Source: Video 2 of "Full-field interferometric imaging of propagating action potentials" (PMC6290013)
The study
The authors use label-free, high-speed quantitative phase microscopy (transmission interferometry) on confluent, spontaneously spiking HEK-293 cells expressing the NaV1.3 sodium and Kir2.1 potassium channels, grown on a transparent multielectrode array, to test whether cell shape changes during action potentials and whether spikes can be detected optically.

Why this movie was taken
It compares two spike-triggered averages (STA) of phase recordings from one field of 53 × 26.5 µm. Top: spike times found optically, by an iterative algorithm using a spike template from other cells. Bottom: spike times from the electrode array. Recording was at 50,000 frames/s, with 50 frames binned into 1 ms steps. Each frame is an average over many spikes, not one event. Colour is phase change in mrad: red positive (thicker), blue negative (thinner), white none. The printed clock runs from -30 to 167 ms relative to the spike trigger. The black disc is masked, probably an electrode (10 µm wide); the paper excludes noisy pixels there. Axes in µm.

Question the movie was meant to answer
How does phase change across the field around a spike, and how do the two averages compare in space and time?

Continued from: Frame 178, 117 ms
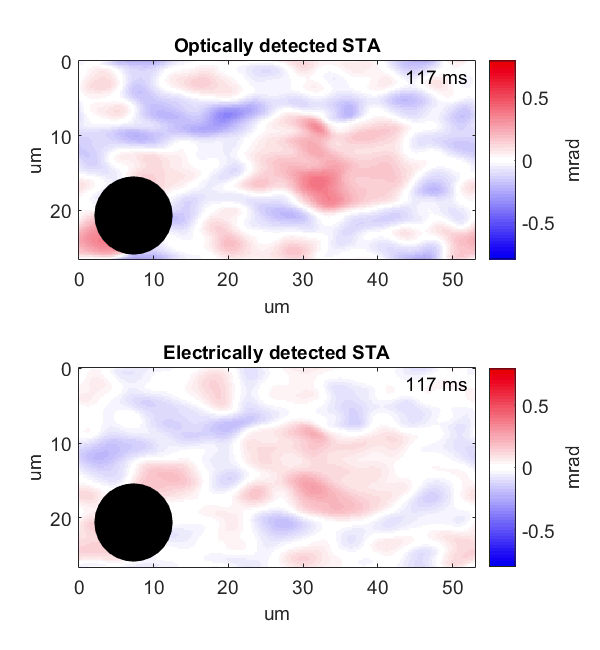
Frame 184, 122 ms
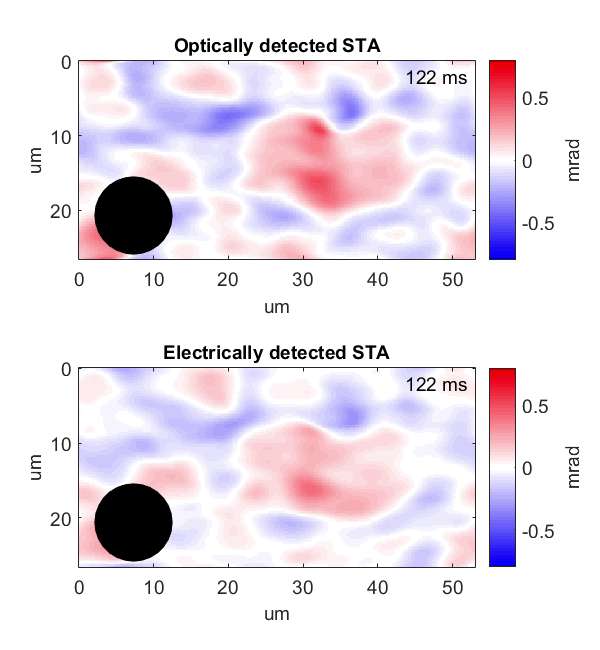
The cells now rebuild most of the original spike pattern, which makes a second action potential, probably in many of the averaged sweeps, the best explanation. At 102 ms I argued that renewed depolarization should restore the broad lobes and notch together. From 117 to 122 ms they return in both averages: the main thickening rises to about 0.55 mrad optically and 0.4 mrad electrically, the smaller lobe refills, and the notch deepens to about -0.4 and -0.35 mrad. The sharp spot at the margin barely grows electrically, so the notch and lobes are the better evidence.

For a second response to survive averaging, firing must be fairly regular, near 8 Hz. In other sheets of HEK cells with these two channels, self-sustaining spiral waves set a regular beat, about 3 Hz in one study and variable with culture conditions (PMC3877367); such recurrent waves could pace these cells too. The slower rise fits intervals that vary by several milliseconds, though the residual thickening also contributes to its height.

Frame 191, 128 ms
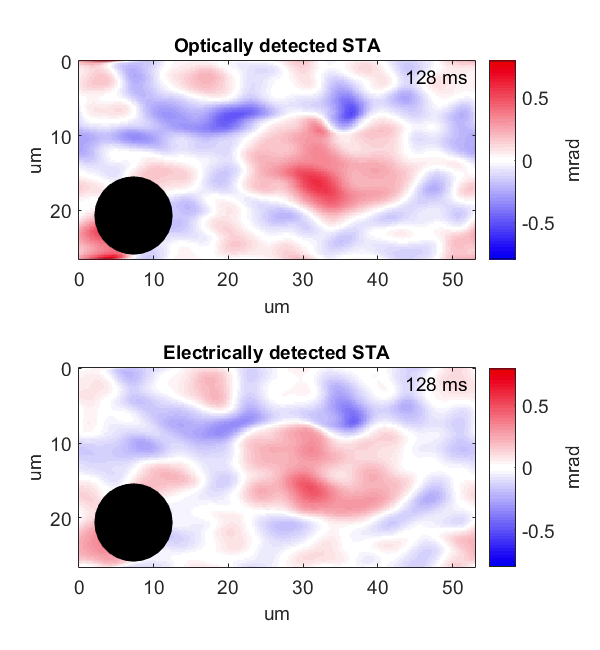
The cells approach the peak of the probable second spike response, with many of them presumably now in the depolarized plateau. From 122 to 128 ms the main thickening rises to about 0.6 mrad in the optically timed average and nearly 0.5 mrad in the electrically timed one, close to the first peak. Subtracting the residue left near 102 ms, the gain is roughly 0.35 mrad in both, smaller than the first response, as expected if jittered intervals smear the second spike. The smear also shows in time: this electrical rise takes more than twice as long as the first.

The notch deepens alongside, to about -0.55 and -0.45 mrad, so cell height is again redistributed in the original pattern. The optical sharp spot fades while the lobes grow, so it was probably residual motion rather than part of the spike.

The band toward the electrode also deepens in both averages, as it did around the first spike and after recovering between the two. The patch beneath the larger lobe has thinned again too, now about equally in the two averages. Both places therefore carry a spike-linked component, with optical noise added.

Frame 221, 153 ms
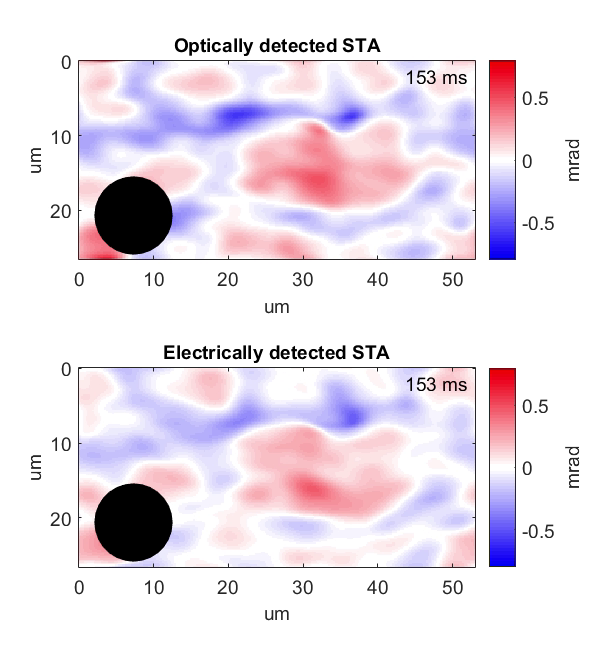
The cells hold the second deformation and then begin to relax, as expected if a plateau precedes slow repolarization. Peak thickening stays near 0.6 mrad in the optically timed average and 0.5 mrad in the electrically timed one until about 145 ms. By 153 ms it eases to roughly 0.5 and 0.45 mrad, while the outline stays in place. Varying intervals between spikes could broaden this top, so it need not mean longer depolarization in any one cell.

The notch fluctuates optically without clear recovery and only starts to weaken electrically, much as it lagged the thickening after the first spike. The margin beside it thickens between about 139 and 150 ms, strongly in the optical average and more weakly in the electrical one, then fades. Since this margin has risen and fallen repeatedly, both during spikes and between them, the change is better read as the same small motion than as part of the plateau.

The band toward the electrode stays thin optically but pales electrically, so noise or slow drift probably still contributes there.

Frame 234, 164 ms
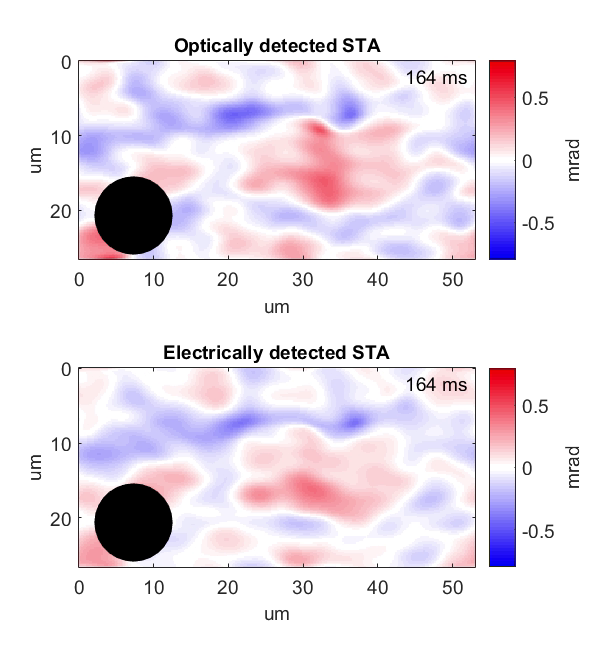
The cells continue a slow, uneven relaxation from the probable second spike, as expected if the membrane is repolarizing gradually in most sweeps. The broad thickening pales in both averages from 153 to 164 ms, by roughly 0.05 mrad or about a fifth, and the notch now recovers with it, from about -0.6 to -0.4 mrad optically and more slightly, from just under -0.5 to -0.4 mrad, electrically. Its recovery again trails the first loss of thickening, as after the first spike.

The strongest region barely relaxes, staying near 0.5 mrad optically and 0.4 mrad electrically. Optically it narrows back toward the column seen near 97 ms, whereas electrically a slanting streak remains at its far end. Slow cortical recoil on top of the earlier residue could leave such a core, but the differing shapes point to noise or drift too.

The sharp marginal spot regrows only optically while the surrounding cell area relaxes, which further separates it from voltage. The band toward the electrode again disagrees, fading optically but deepening slightly electrically.

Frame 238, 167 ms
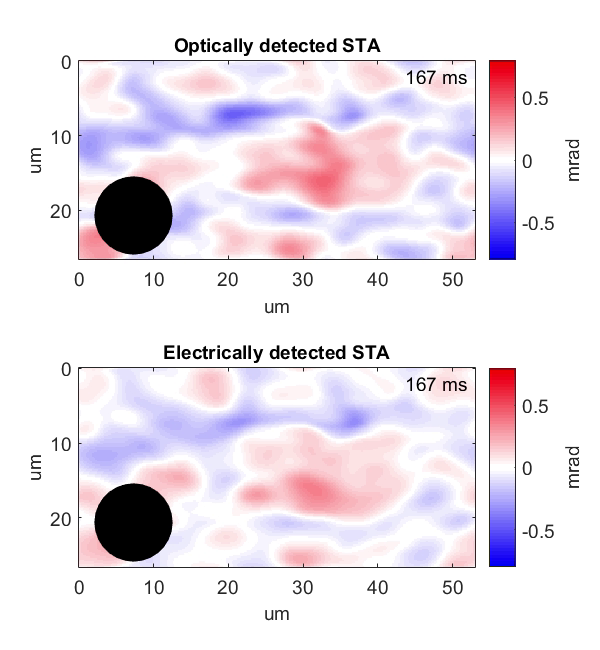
The cells are still relaxing from the probable second spike when the record ends, presumably with the membrane not fully back at rest in many sweeps. From 164 to 167 ms the broad thickening barely changes. Its core stays near 0.45 mrad in the optically timed average and eases to just under 0.4 mrad in the electrically timed one. Since its peak, the second deformation has lost about a third of its height in nearly 30 ms, much as the first did, which suggests the same slow process.

The deepest point of the notch weakens from about -0.4 to -0.35 mrad in both averages, but its area pales mainly optically. The sharp spot beside it fades over the same 3 ms, again only optically. Such paired loss would fit a tiny sideways shift of a steep cell margin, so this fast optical change need not report repolarization. The band toward the electrode pales electrically but persists optically.

Across the movie, both averages place the main thickening and notch alike, which supports a real spike-linked shape change. The optical average is stronger by roughly a tenth to a fifth, rises earlier and carries more local fluctuation, so template selection may inflate it.

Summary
HEK-293 cells in this sheet fire when NaV1.3 current depolarizes them, and Kir2.1 helps return them to rest. Voltage-dependent membrane tension probably then redistributes cell height, although voltage and tension were not measured here. Before the spike, the optically timed average shows weak, changing patches, while the electrically timed one drifts slowly in the opposite sense to the coming response, as if cells were still settling after an earlier spike. A central, roughly cell-sized area then thickens, from about -10 to -7 ms optically and -3 ms electrically, while the notch and the band toward the electrode thin. Most of the change is present by 3 ms, and thickening peaks at 11 to 13 ms near 0.6 and 0.5 mrad. The deformation relaxes slowly in place, halving by about 50 ms and fading until about 90 ms, when a narrow residue remains. From about 105 to 128 ms the pattern rebuilds to nearly its first height, probably because many sweeps contain a second spike. It holds until about 145 ms and is still relaxing at 167 ms.

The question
The movie answers partly. Around the spike, phase rises over the central cell area and falls in the notch and the band toward the electrode. The two averages agree closely on this layout at 11 ms, and both rebuild it from 117 to 128 ms. The optical average is a tenth to a fifth stronger, begins rising several milliseconds earlier, climbs more gradually and fluctuates more locally. The second rise also comes about 3 ms earlier in it, so its triggers probably fall late in the spike and are scattered; template selection may inflate it. No travelling front is resolved, but in the companion recording the deformation crosses a sheet at about 30 µm per ms, which would cross this field in under 2 ms. The movie cannot show how many spikes the two methods share, or how phase relates to membrane voltage.

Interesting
First, the pattern returns near 120 ms in both averages, which suggests fairly regular firing near 8 Hz. I am confident in this: the companion recording also shows a second spike, after about 160 ms, and spiral waves pace other sheets of such cells (PMC3877367). Electrode interspike intervals, and averages of isolated spikes only, would test it.

Second, the shape rises within milliseconds but takes about 50 ms to relax halfway, here and in the companion recording. Voltage may plateau, the cortex may recoil slowly, or spike durations may vary. The slow decline is clear, but its cause is not. Simultaneous voltage imaging or patch clamp, with and without actin disruption, could separate these.

Third, two kinds of motion do not follow the spike. A margin beside the notch rises and falls roughly every 28 ms in both averages, as at 32 and 61 ms optically, probably from a small vibration; patches beside the electrode change slowly through the whole record, probably from creep. Averages around random times would show whether either depends on firing.

Fourth, two thickened lobes flank a weak centre and border a thinning notch. They could be coupled neighbours or one unevenly attached cell; I cannot choose. A membrane label would show the borders, and a gap-junction blocker would test coupling.

